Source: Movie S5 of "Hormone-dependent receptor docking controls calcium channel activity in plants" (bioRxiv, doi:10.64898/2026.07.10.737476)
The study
The authors investigate how the auxin receptor AFB1 works in Arabidopsis thaliana roots. They use an engineered receptor, ccvAFB1, designed to bind a synthetic auxin, cvxIAA, that the plant's own auxin receptors are not able to recognise.

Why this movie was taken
It tests a ccvAFB1 version carrying mutations in its putative adenylate cyclase and guanylate cyclase (AC/GC) motifs. Two living seedling roots are filmed together in a microfluidic chip on a vertical spinning disk microscope: Col-0 wild type (left, "WT") and a root expressing ccvAFB1dAC/GC-mScarlet (right, "ccvAFB1 AC/GC"). Both express the calcium sensor GCaMP3 (green, brighter when cytosolic calcium rises). Magenta is the mScarlet-tagged receptor in the right root, and also a fluorescent dextran tracer in the medium, which is less concentrated in the treatment solution, so a drop in medium signal marks the solution change. cvxIAA (500 nM) is applied at time 0. One frame every 7 s; printed clock from -01:45 to 08:24 (m:s). Scale bar 50 µm.

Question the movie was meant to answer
Does the GCaMP3 signal change in either root after cvxIAA is applied, and if so, when and where?

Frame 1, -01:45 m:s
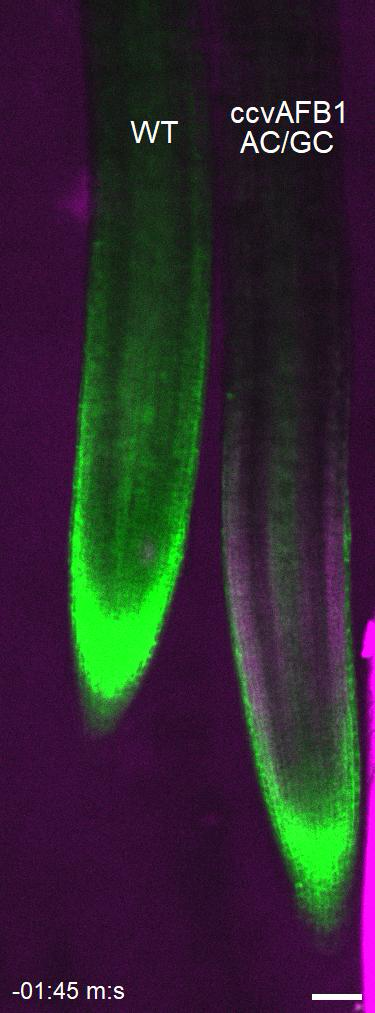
Two intact, growing root tips are unstimulated in control medium, before the synthetic hormone arrives. In each, the cap covers a dividing meristem, and shootward of it cells pass through the transition zone into rapid elongation. In other work, auxin entering root cells acts through AFB1, a largely cytoplasmic receptor, to raise cytosolic calcium, depolarise the membrane and slow elongation within seconds to minutes, too fast for new gene expression; the calcium channel CNGC14 is needed for the calcium and membrane responses (PMC7048394, PMC10414970). cvxIAA should engage only ccvAFB1, so the wild type controls for the compound and the fluid switch, while the other root tests whether the receptor can trigger calcium entry with its putative cyclase motifs mutated.

GCaMP3 is strongest in the cap and outer tissues around the tip and weaker shootward, with no obvious wave or local flare in this single frame. That pattern, and the wild type's brighter signal, may reflect reporter expression and optical depth as much as calcium, and the partly saturated cap could hide a further rise. The mScarlet-tagged receptor is strongest in the outer tissues flanking the meristem and extends shootward, weakest in the layers just inside them, and intermediate in the stele, at roughly half the outer level, though out-of-focus light may add there. This resembles native AFB1, which is high in root epidermis and vascular tissue and low in meristematic cortex and endodermis (PMC7048394). Dextran still labels the surrounding medium, setting the pre-treatment baseline.

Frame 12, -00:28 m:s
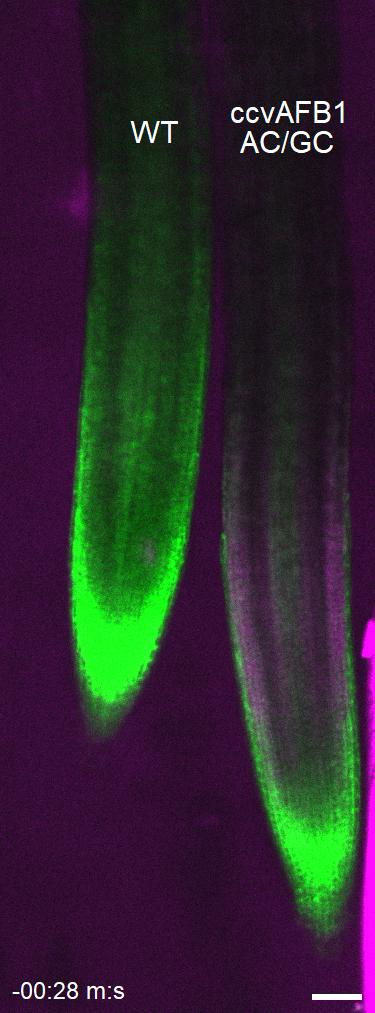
Both roots are still at their pre-treatment baseline and keep growing: each tip has advanced by about 4 to 6 micrometres, consistent with continuing expansion in the elongation zone pushing the cap forward, a little faster in the ccvAFB1dAC/GC root. The dextran signal around them is unchanged, so cvxIAA has not yet arrived.

Neither root shows a sustained or spreading calcium change. GCaMP3 keeps its pattern of strong cap and outer-tissue signal, with only slight fluctuation shootward. In the ccvAFB1dAC/GC root, small surface patches differ between times: a spot on one flank above the meristem disappears, a short patch nearer the tip on the same flank brightens from about -00:42, and the thin outermost cells on the opposite flank, bright at first, fade. Both patches lie near the shootward edge of a thin outermost layer, probably lateral root cap. These are probably spontaneous calcium changes in one or a few cells, although growth carrying cells through the focal plane could contribute. They precede the ligand, so a receptor response should be judged by a broader, coordinated rise. The tagged receptor's distribution is unchanged.

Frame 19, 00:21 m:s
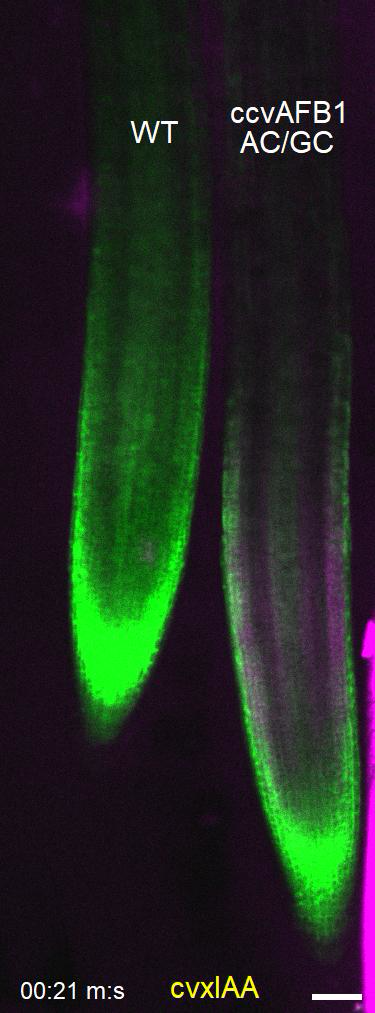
The ccvAFB1dAC/GC root is starting to raise cytosolic calcium within seconds of meeting cvxIAA, while the wild type stays near its baseline. Dextran around the roots begins to fall at about -00:07 and is low by 00:07, so the ligand probably reaches the root surface just around the nominal time 0. GCaMP3 then brightens, faintly by 00:14 and clearly by 00:21, in the outer cells on both flanks, from beside the meristem through the transition zone and into early elongation. This is the coordinated rise that the earlier isolated spots lacked.

The response is strongest in outer tissues, probably epidermis and lateral root cap, which meet the ligand first and lie within or beside the receptor-rich layers; the stele changes little. Calcium entry through channels such as CNGC14 would fit this speed, but the movie does not identify the channel. The wild type experienced the same fluid switch, arguing against a mechanical or compound effect. The mutated cyclase motifs therefore appear dispensable for starting the response.

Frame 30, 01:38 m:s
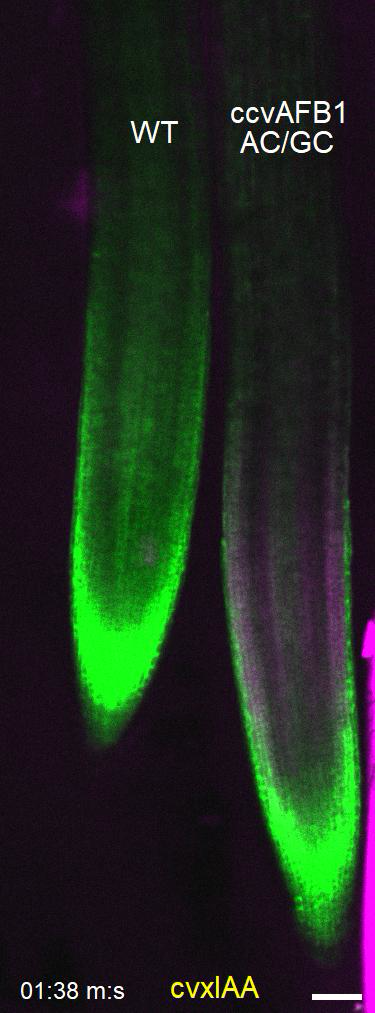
The ccvAFB1dAC/GC root completes most of the first phase of its calcium response, a two- to threefold outer transient that sweeps toward the tip. GCaMP3 peaks in the outer cells of the transition zone and early elongation zone at about 00:28 to 00:35, then beside the meristem at about 00:49 and nearer the cap at about 00:56 to 01:17. On one flank it also spreads shootward, peaking there at about 00:49. Transition-zone cells dim first and are fairly close to baseline by about 01:24, while dim elongating cells further shootward and the youngest flanking cells remain elevated at 01:38.

Dextran stays low, so calcium falls although the ligand is probably still present. Channel closure plus removal by calcium pumps and exchangers would explain this. The treatment solution reached the tips first, so delivery order does not explain the rootward shift; it could be a signal passing between cells, or a slower response in younger cells. The stele does not join this transient and sits slightly below its baseline, while the layers just inside the flanks rise modestly.

The wild type shows no comparable wave, so the response still depends on the engineered receptor. The mutant receptor thus supports an organised transient, although its strength relative to unmutated ccvAFB1 cannot be judged here.

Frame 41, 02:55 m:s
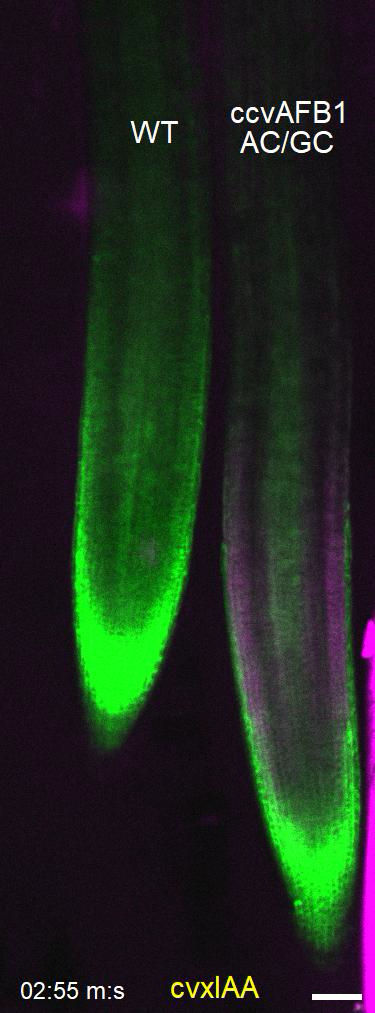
The ccvAFB1dAC/GC root moves into a slower, second phase: calcium relaxes in the outer tissues while a rise works inward to the stele. GCaMP3 falls in the outer cells flanking the meristem to about baseline, so the first transient has ended there too. The layers between epidermis and stele rise modestly first, then the edge of the stele by about 02:20 to 02:34, and its centre is still climbing at 02:55. The stele responds earliest in the elongation zone, at about 02:00, and progressively later toward the meristem, a front moving tipward at roughly 5 micrometres per second. By 02:55 it forms a continuous central strand reaching down into the shootward meristem.

This outside-to-inside order fits a signal relayed inward from the outer tissues. Slow cvxIAA penetration to receptor already present in the stele, at about half the outer level, would give the same order; the movie does not separate these. Dextran stays low, so no new fluid switch triggers it.

The wild type shows no matching change, so the inner response also appears to need the engineered receptor, and intact cyclase motifs are not required for it.

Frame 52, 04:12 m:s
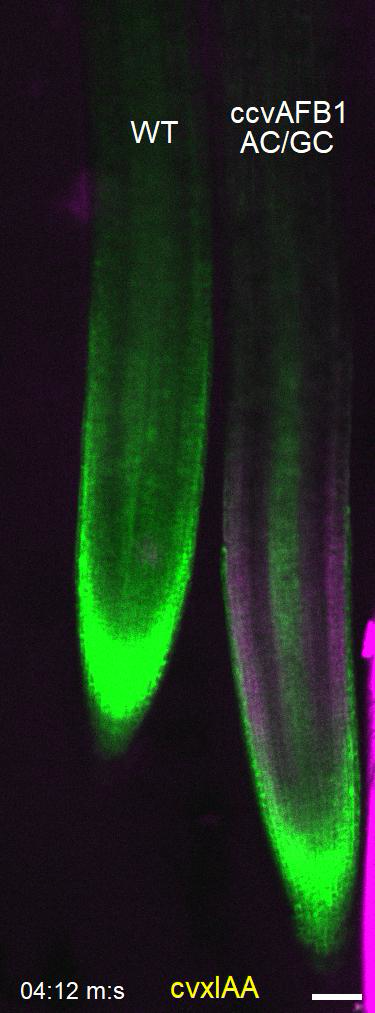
The ccvAFB1dAC/GC root carries its second calcium phase to its peak: the stele now holds the clearest elevation outside the cap region. GCaMP3 in the central strand reaches about 1.6 to 2 times baseline, peaking near 03:23 to 03:37 in the transition zone and upper meristem and near 03:44 further into the meristem. By 04:12 the elongation-zone and meristematic stretches are already falling, while the transition zone stays close to its peak. The strand rises and falls more slowly than the outer response did.

The centre of the stele rises after its edge, and the layers between stele and epidermis fall back as the centre peaks. The calcium elevation therefore passes inward as a transient, so the intervening cells need not stay high once it has passed. Relay and slow ligand penetration both remain possible. A rounded peak means that entry or release only briefly balances removal by pumps and exchangers.

The outer flanks settle slightly below their starting level. The wild type begins to bend sideways but has no comparable central rise, supporting receptor dependence of this phase too. Both roots keep growing, at about 3 micrometres per minute.

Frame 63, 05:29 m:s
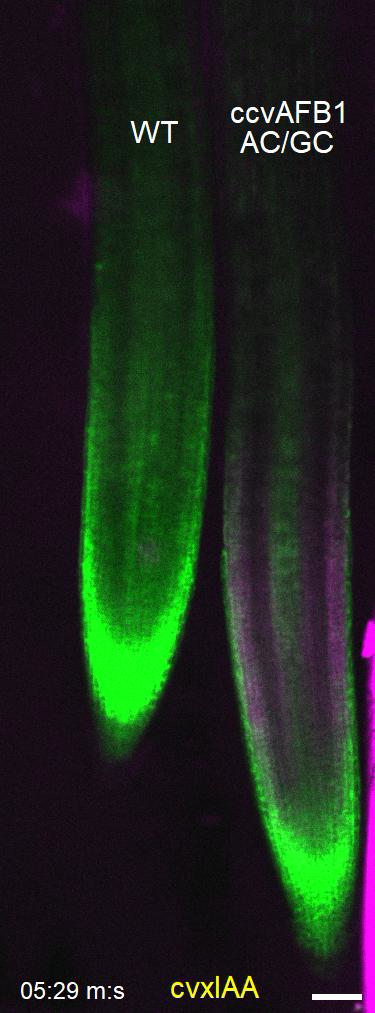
The ccvAFB1dAC/GC root brings its stele phase down while its outer tissues rise weakly a second time. The stele's GCaMP3 signal weakens through the transition zone and meristem, leaving a fainter, patchier central strand at 05:29. Over the same interval the outer cells of both flanks, in the transition zone and beside the meristem, brighten by roughly 15 to 35 percent from their low point at about 04:00. The tagged receptor's signal in those cells stays steady, so a focal shift is an unlikely cause. This is much smaller and slower than the first transient; renewed calcium entry as the channels recover is one possibility.

In the stele, calcium removal now probably exceeds entry or release. Dextran stays low, so ligand washout is an unlikely cause, and receptor or channel desensitisation is possible.

The wild type shows no comparable change, apart from one small persistent spot on its flank. Both roots keep growing, at about 3.2 micrometres per minute in the wild type and 2.8 in the ccvAFB1dAC/GC root, which grew at about 4.2 before the ligand. This modest slowing fits the rapid growth inhibition known from AFB1 signalling, but with one root each, drift or contact with the neighbouring chamber structure could contribute.

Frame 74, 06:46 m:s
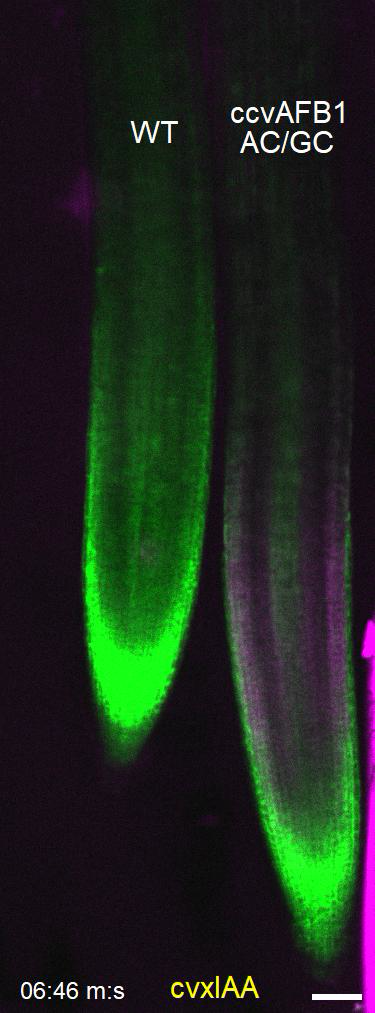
The ccvAFB1dAC/GC root is close to the end of its second calcium phase. GCaMP3 in the stele keeps fading, leaving only a weak, diffuse central strand through the transition and early elongation zones by 06:46. The weak outer rise holds on both flanks until about 06:00 to 06:20 and then eases back too. Calcium removal probably again outpaces entry or release, although dextran stays low and cvxIAA is presumably still present, so the response appears to adapt rather than follow ligand presence.

A short patch of outermost cells on one flank, at the shootward end of the receptor-rich region and probably in the lateral root cap, brightens by 06:32 and persists at 06:46. It stays local and resembles the pre-treatment patches more than a second wave.

The wild type shows no coordinated rise. Its signal dims steadily throughout, so bleaching or a focal shift may explain part of the decline in both roots. It keeps advancing at about 3.3 micrometres per minute while the ccvAFB1dAC/GC root advances at about 2.6, a slow further loss of speed consistent with partial growth inhibition.

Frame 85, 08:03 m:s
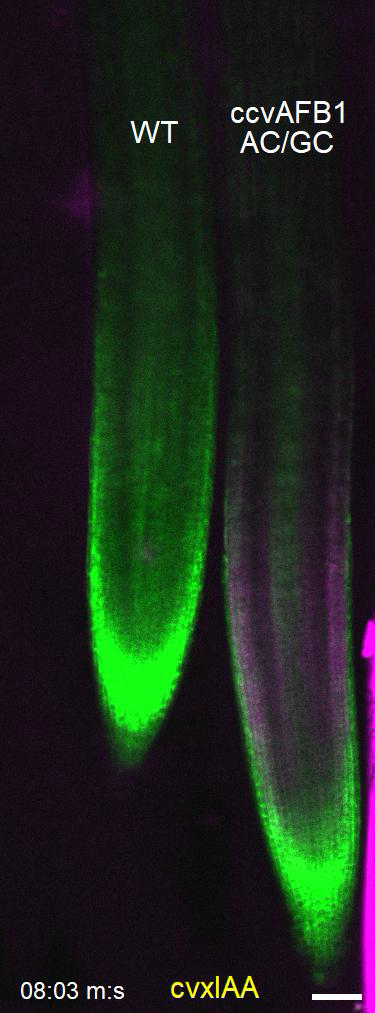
The ccvAFB1dAC/GC root has almost finished its response and settles into a quiet state. GCaMP3 in the stele fades a little further, leaving a faint, diffuse strand through the transition and early elongation zones, while the flanking outer cells ease to about their starting level. Dextran stays low, so calcium remains down although cvxIAA is presumably still present. This supports adaptation, perhaps through receptor or channel desensitisation, though bleaching may add to the slow decline.

The short patch of outermost cells near the shootward end of the receptor-rich region fluctuates and is weaker at 08:03 without spreading, which fits a local event rather than a new wave. The tagged receptor keeps its distribution, so the decline does not reflect visible receptor loss.

The wild type still shows no coordinated rise. Its tip swings sideways by several micrometres, more than its shootward part does, so the root is bending. The wild type keeps its earlier growth rate, about 3.3 micrometres per minute, while the ccvAFB1dAC/GC root has slowed to about 2.2, roughly half its rate before the ligand.

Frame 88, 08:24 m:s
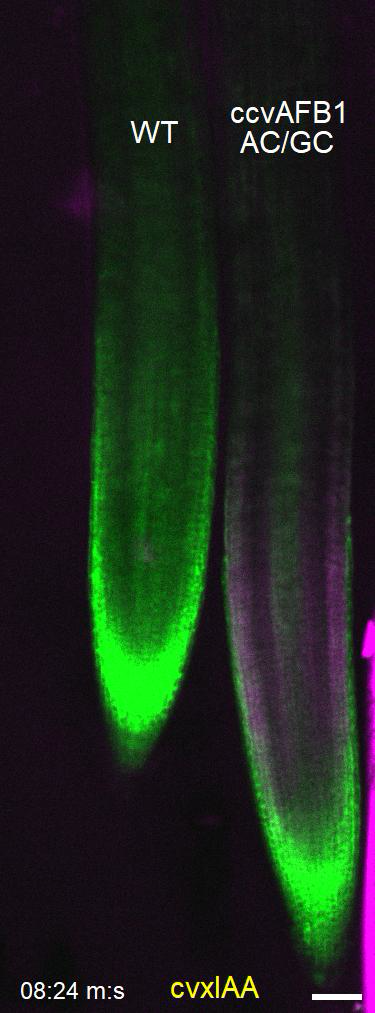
Neither root visibly changes its overall calcium state over these last 21 seconds. In the ccvAFB1dAC/GC root, the cap and flanking cells hold their GCaMP3 signal, the stele keeps only a faint, diffuse strand, and no new wave starts while dextran stays low; only the local patch of outermost cells flickers slightly. The root therefore ends the recording in a settled state with cvxIAA presumably still present, as expected if signalling has adapted. The wild type is equally steady, and this interval is too short to add anything about growth.

Across the movie, only the receptor-expressing root responds: a fast rise in outer tissues within about 20 seconds that shifts toward the tip, then a slower transient that moves inward and tipward through the stele over roughly 2 to 7 minutes, with a weak second outer rise as the stele falls. That root also slows to about half its starting growth rate while the wild type does not. Intact AC/GC motifs thus seem unnecessary for triggering these calcium responses. With one root per genotype and no unmutated ccvAFB1 alongside, a subtler effect on strength or timing cannot be excluded.

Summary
Auxin receptor AFB1 can raise cytosolic calcium in root cells within seconds, too fast for new gene expression. Here cvxIAA should activate only the engineered receptor, so the wild type controls for the compound and the fluid switch. Both roots are at baseline until the dextran signal falls, around -00:07 to 00:07. In the ccvAFB1dAC/GC root, GCaMP3 then rises in outer cells from the meristem flanks to early elongation, faintly by 00:14 and clearly by 00:21. It peaks at two to three times baseline, at about 00:28 to 00:35 in the transition zone and 00:49 or later beside the meristem. Transition-zone cells are fairly close to baseline by about 01:24; other outer cells recover more slowly. A second, slower rise moves inward to the stele from about 02:00, sweeps tipward, peaks near 03:23 to 03:44 and mostly fades by 06:46. Outer tissues rise weakly again at about 05:00 to 06:20. The root then stays quiet to 08:24 with cvxIAA presumably still present, suggesting adaptation. The wild type shows no coordinated calcium response. Both tips keep advancing, but the responding root slows.

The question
Yes: GCaMP3 changes in the ccvAFB1dAC/GC root and not, in any coordinated way, in the wild type. The first rise appears at 00:14 to 00:21 in outer tissues of the meristem flanks, transition zone and early elongation zone; compare -01:45 with 00:21. The second is in the stele, clear at 02:55 and 04:12 and faded by 06:46. The movie answers when and where clearly for these two roots. The AC/GC motifs seem unnecessary for triggering calcium: the companion movie of unmutated ccvAFB1 shows the same order, outer tissues first and then a tipward rise in the stele. One root per genotype and movie, and a partly saturated cap, leave differences in strength and timing unresolved.

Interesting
1. The stele responds about two minutes late although it carries visible receptor, at roughly half the outer level. The rise passes through the layers between and reaches the stele's edge before its centre. Outer tissues may relay a signal inward, or cvxIAA may penetrate slowly. The inward order is clear, its cause uncertain. Tissue-specific ccvAFB1 expression, in epidermis or stele alone, would separate these.

2. Both phases move toward the tip: the outer transient peaks first in the transition and early elongation zones, then beside the meristem, and the stele follows the same direction at roughly 5 micrometres per second. The treatment solution reached the tips first, so delivery order does not explain this. A signal could travel tipward, or younger cells could respond more slowly. I am sure of the order, less of propagation. Local cvxIAA application, or cutting expression from one zone, would test this.

3. Both tips advance by roughly 30 µm, but the responding root slows from about 4.2 to 3.3 µm per minute in the first 100 seconds after cvxIAA and to about 2.2 by the end, while the wild type stays near 3.3. This suggests that the mutant receptor still inhibits growth, at least partly. The unmutated ccvAFB1 root in the companion movie slows by a similar fraction. Confidence is moderate, given short baselines, one root each and possible chamber contact; tracking many roots with longer baselines would test it.

